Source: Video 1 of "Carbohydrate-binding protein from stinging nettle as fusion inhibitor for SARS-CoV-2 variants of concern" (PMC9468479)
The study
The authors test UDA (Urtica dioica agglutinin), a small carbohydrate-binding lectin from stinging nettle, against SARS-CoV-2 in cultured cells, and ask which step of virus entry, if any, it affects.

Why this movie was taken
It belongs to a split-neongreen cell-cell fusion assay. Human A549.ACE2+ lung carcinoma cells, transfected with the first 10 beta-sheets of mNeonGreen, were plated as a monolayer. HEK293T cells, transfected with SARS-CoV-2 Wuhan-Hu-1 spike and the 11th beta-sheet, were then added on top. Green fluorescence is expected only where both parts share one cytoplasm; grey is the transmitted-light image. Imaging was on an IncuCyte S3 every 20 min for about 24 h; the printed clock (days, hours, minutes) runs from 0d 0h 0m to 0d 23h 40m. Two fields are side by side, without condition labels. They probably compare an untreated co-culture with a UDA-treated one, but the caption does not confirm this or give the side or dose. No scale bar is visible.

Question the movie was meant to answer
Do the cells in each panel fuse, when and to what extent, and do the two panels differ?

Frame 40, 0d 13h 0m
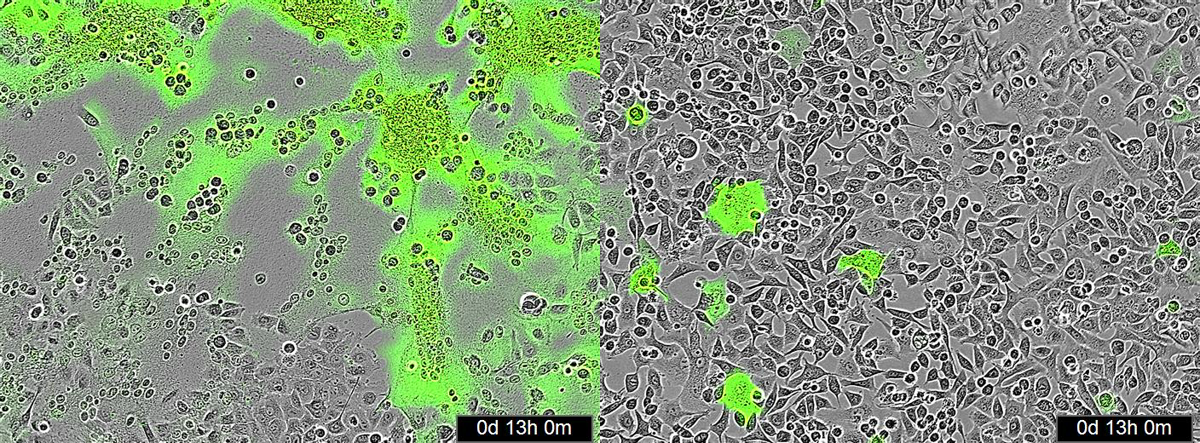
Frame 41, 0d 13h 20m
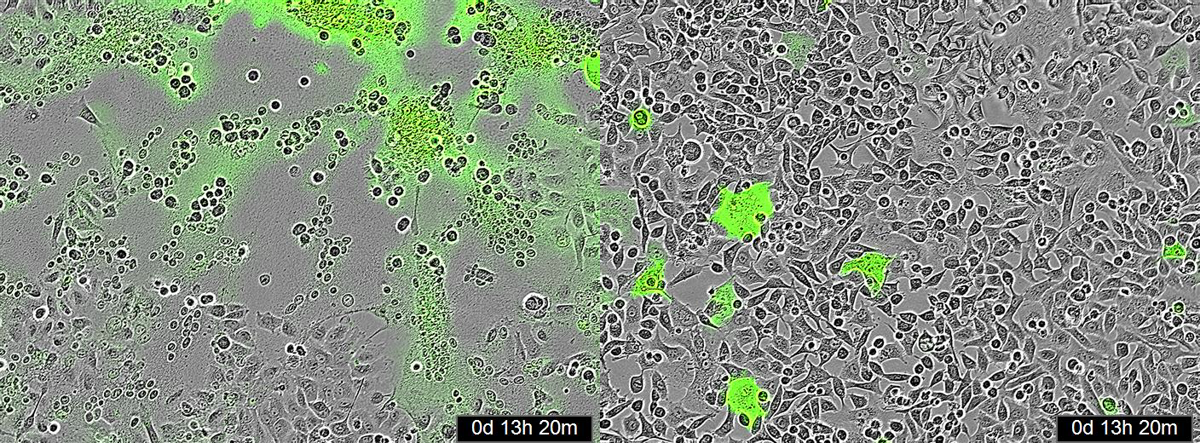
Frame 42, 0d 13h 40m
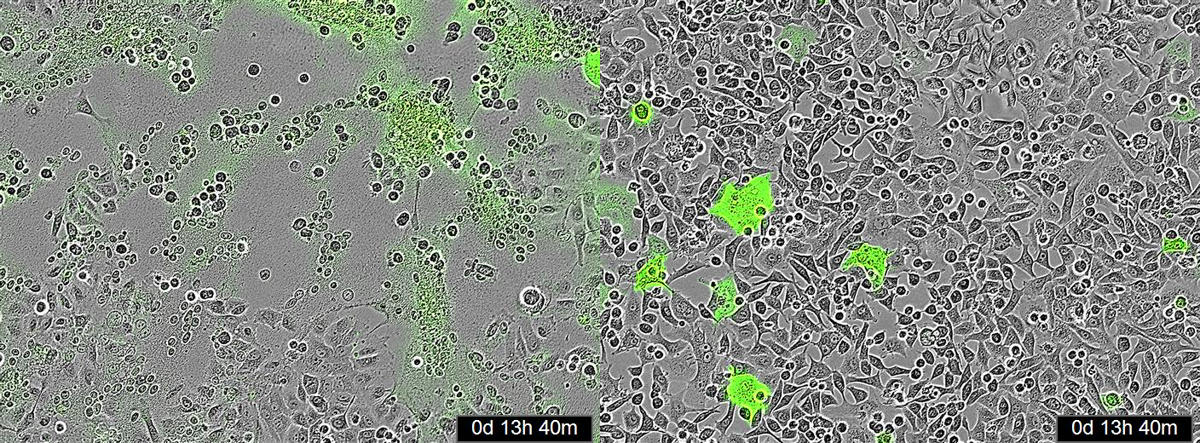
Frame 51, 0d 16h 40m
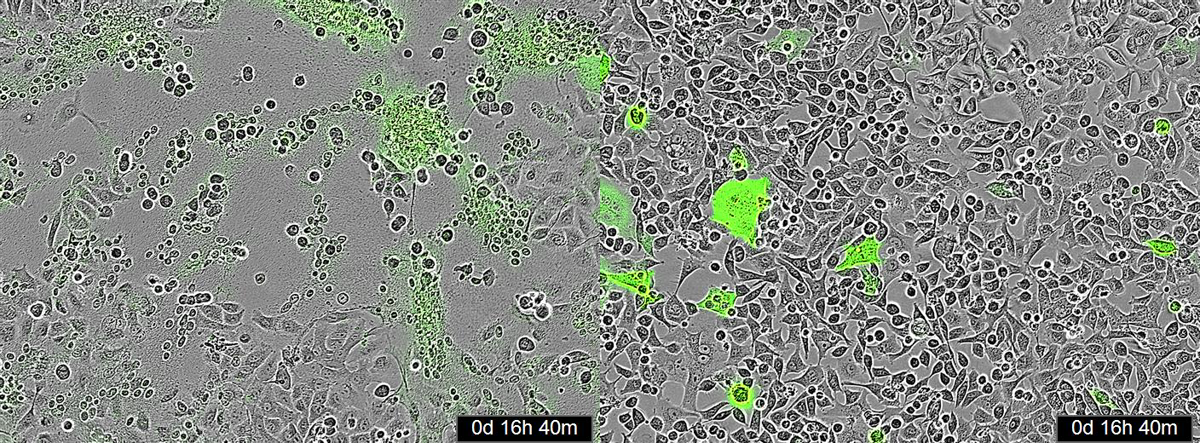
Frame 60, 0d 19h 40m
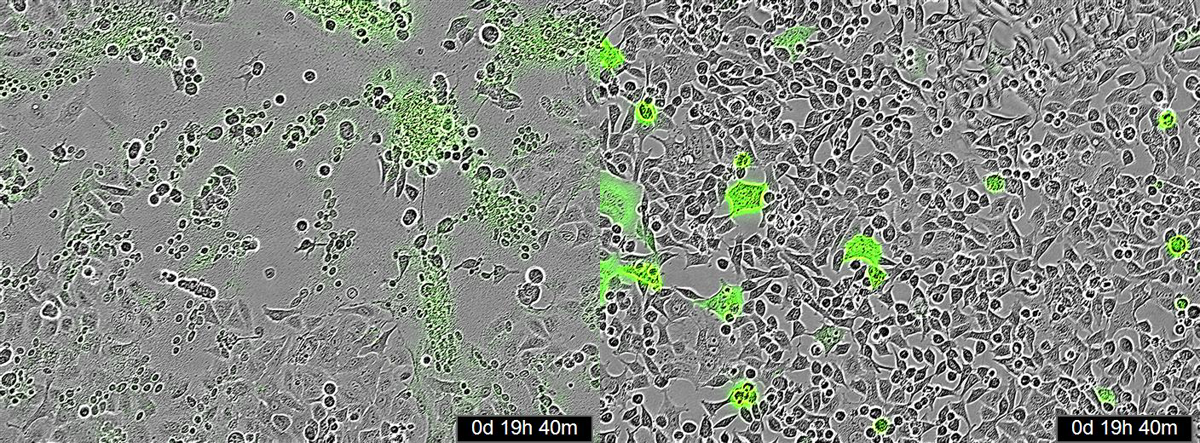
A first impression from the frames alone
A blebbed dark body recovers as spiky, motile-looking cells after the collapse. Seen: an unlabelled elongated body surrounded by syncytium becomes shrunken with bulbous protrusions at 13h0, as the area fails. It stays knobbly for about three hours, pulls apart from about 16h, and by about 18h40 forms at least two star-shaped cells with long processes, still present at 23h40. Inference: an unfused passenger was stressed when the syncytium died, then recovered. Recovery from near-death (anastasis-like), or mere loss and regain of footing, would fit. Shape alone would have scored this body as dead.

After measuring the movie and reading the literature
"Revived" body is probably one cell dividing
A knobbly dark body left when a giant fused cell burst looked as if it came back from near death, but frame-by-frame viewing of this one body shows that it most likely was a living cell beside stationary debris, which rounded up, split into two and spread out again.

No marker of DNA, caspase or membrane integrity exists in this movie, so neither death nor mitosis can be proved. What can be tested is shape and continuity, and these favour an ordinary division.

When the untreated syncytium burst at about 13 h, it left dark, mostly unlabelled bodies on bare ground. The first reader's body is real, and its endpoints are as described: knobbly at 13h00, star-shaped cells later. It is an oval, largely green-excluding cell from at least 10 h. It is elongated to 14h20, then a round outline with an inner bar at 15h00-15h20, then two cells at 15h40, which separate and spread by 17h00. Two of two reference dividing cells in the movie, one in each field, follow the same course.

The main rival is two stuck cells parting. Conserved area does not settle this: the body goes from 157 to 154 px, or 193 to 187 in a second segmentation, but a stranded pair that visibly joins and parts also conserves area (176 to 192 px). The tracked body was rounder just before the split (axis ratio 0.81 against 0.55-0.66) and carried a central bar, so I put division at about 88%.

At least two 'bulbous protrusions' are not part of the moving cells. The lower and left knobs stay put for up to 11 h while the daughters move. They are probably remnants of the syncytium, since nearby nuclei sharpened at the same moment; this is inference. Another knob may be a true bleb.

Division does not explain every spiky cell. Of 14 hand-picked stranded bodies, 6 spread; two of these went from one to two (and one of those two pairs later rejoined), and four spread without a division being seen. Seven stayed round and one was unclear. For the four, regaining footing is the simpler account, as detached cells are known to do. Anastasis needs evidence that death had begun, which is absent.

The source paper labels the left panel untreated and attributes late signal loss to syncytial lysis; Figure 5 stops at 12 h, and the passages read do not follow survivors. Mitotic rounding and respreading are published, as is syncytial rupture. What remains is small: in one field, some stranded cells outlive the syncytium. The useful caution stands: debris beside a cell can pass for blebs, and shape alone misjudges viability.

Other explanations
1. Two stuck cells (or cell-in-cell) separating, about 8%. For: the pair at (400,215) joins and parts with area conserved. Against: one round outline with a central bar just before the split, and an earlier single oval.
2. Anastasis-like recovery, about 3%. For: shrinkage and knobs at 13h00, later spreading; anastatic cells can proliferate. Against: two knobs are stationary and outlast the event; rounding and splitting about 2-2.7 h later; no death marker.
3. Loss and regain of footing. As the cause of the shrinkage at frames 39-40: likely, about 70%, compatible with division. As the whole story for this body: below 5%, since one becomes two. It is the better account of the 4 of 14 stranded bodies that spread without seen division.
4. Cells crawled in: below 1%; continuous tracking over empty ground.
5. Static debris: below 1%; daughters move and change shape while the knob does not.

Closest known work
NEAREST: PMC7614879 (passages read): label-free movies of metaphase, division and daughter respreading, altered when cell-substrate adhesion is lost. Same shape sequence; no syncytium. Nothing new is left about the division itself; only its setting, on ground cleared by syncytial lysis.
PMC10165398 (passages read): detached interphase cells round, stay viable and respread. Same as the non-dividing stranded bodies; not after syncytial death.
PMC8384103 (passages read): spike/ACE2 syncytia bubble at 12 h and rupture by GSDME pyroptosis. Same death of the host; survivors not followed in passages read.
PMC5655817 (passages read): anastasis, with shrinkage, blebbing and caspase-3 or annexin evidence. Looks similar; none of these markers exists here.
PMC5624876 (passages read): inner cell exited in 4 of 13 entotic pairs. Relevant only if the body was truly internalised, which is unknown.
PMC6170572 (anastasis review): seen in search only.

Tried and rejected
Area conservation as proof of division: withdrawn, because the parting pair conserves area too. Equal daughters: 0.95 in one segmentation, 0.72 in the other. The second stranded body as an independent mitosis: weakened, since its two cells rejoin. Green in the knobs as proof of syncytial origin: inconclusive because of blocky chroma. Whole-panel drift correction was noisy. Automatic outlines merge cells and knobs at frames 43 and after 60, so those areas were not used. Fates of the 14 bodies were scored by eye on sampled frames, so divisions between them could be missed; two were lost from view after frame 62; the tiles at (260,278), a nucleus-like remnant, and (555,305), off-centre, were excluded.

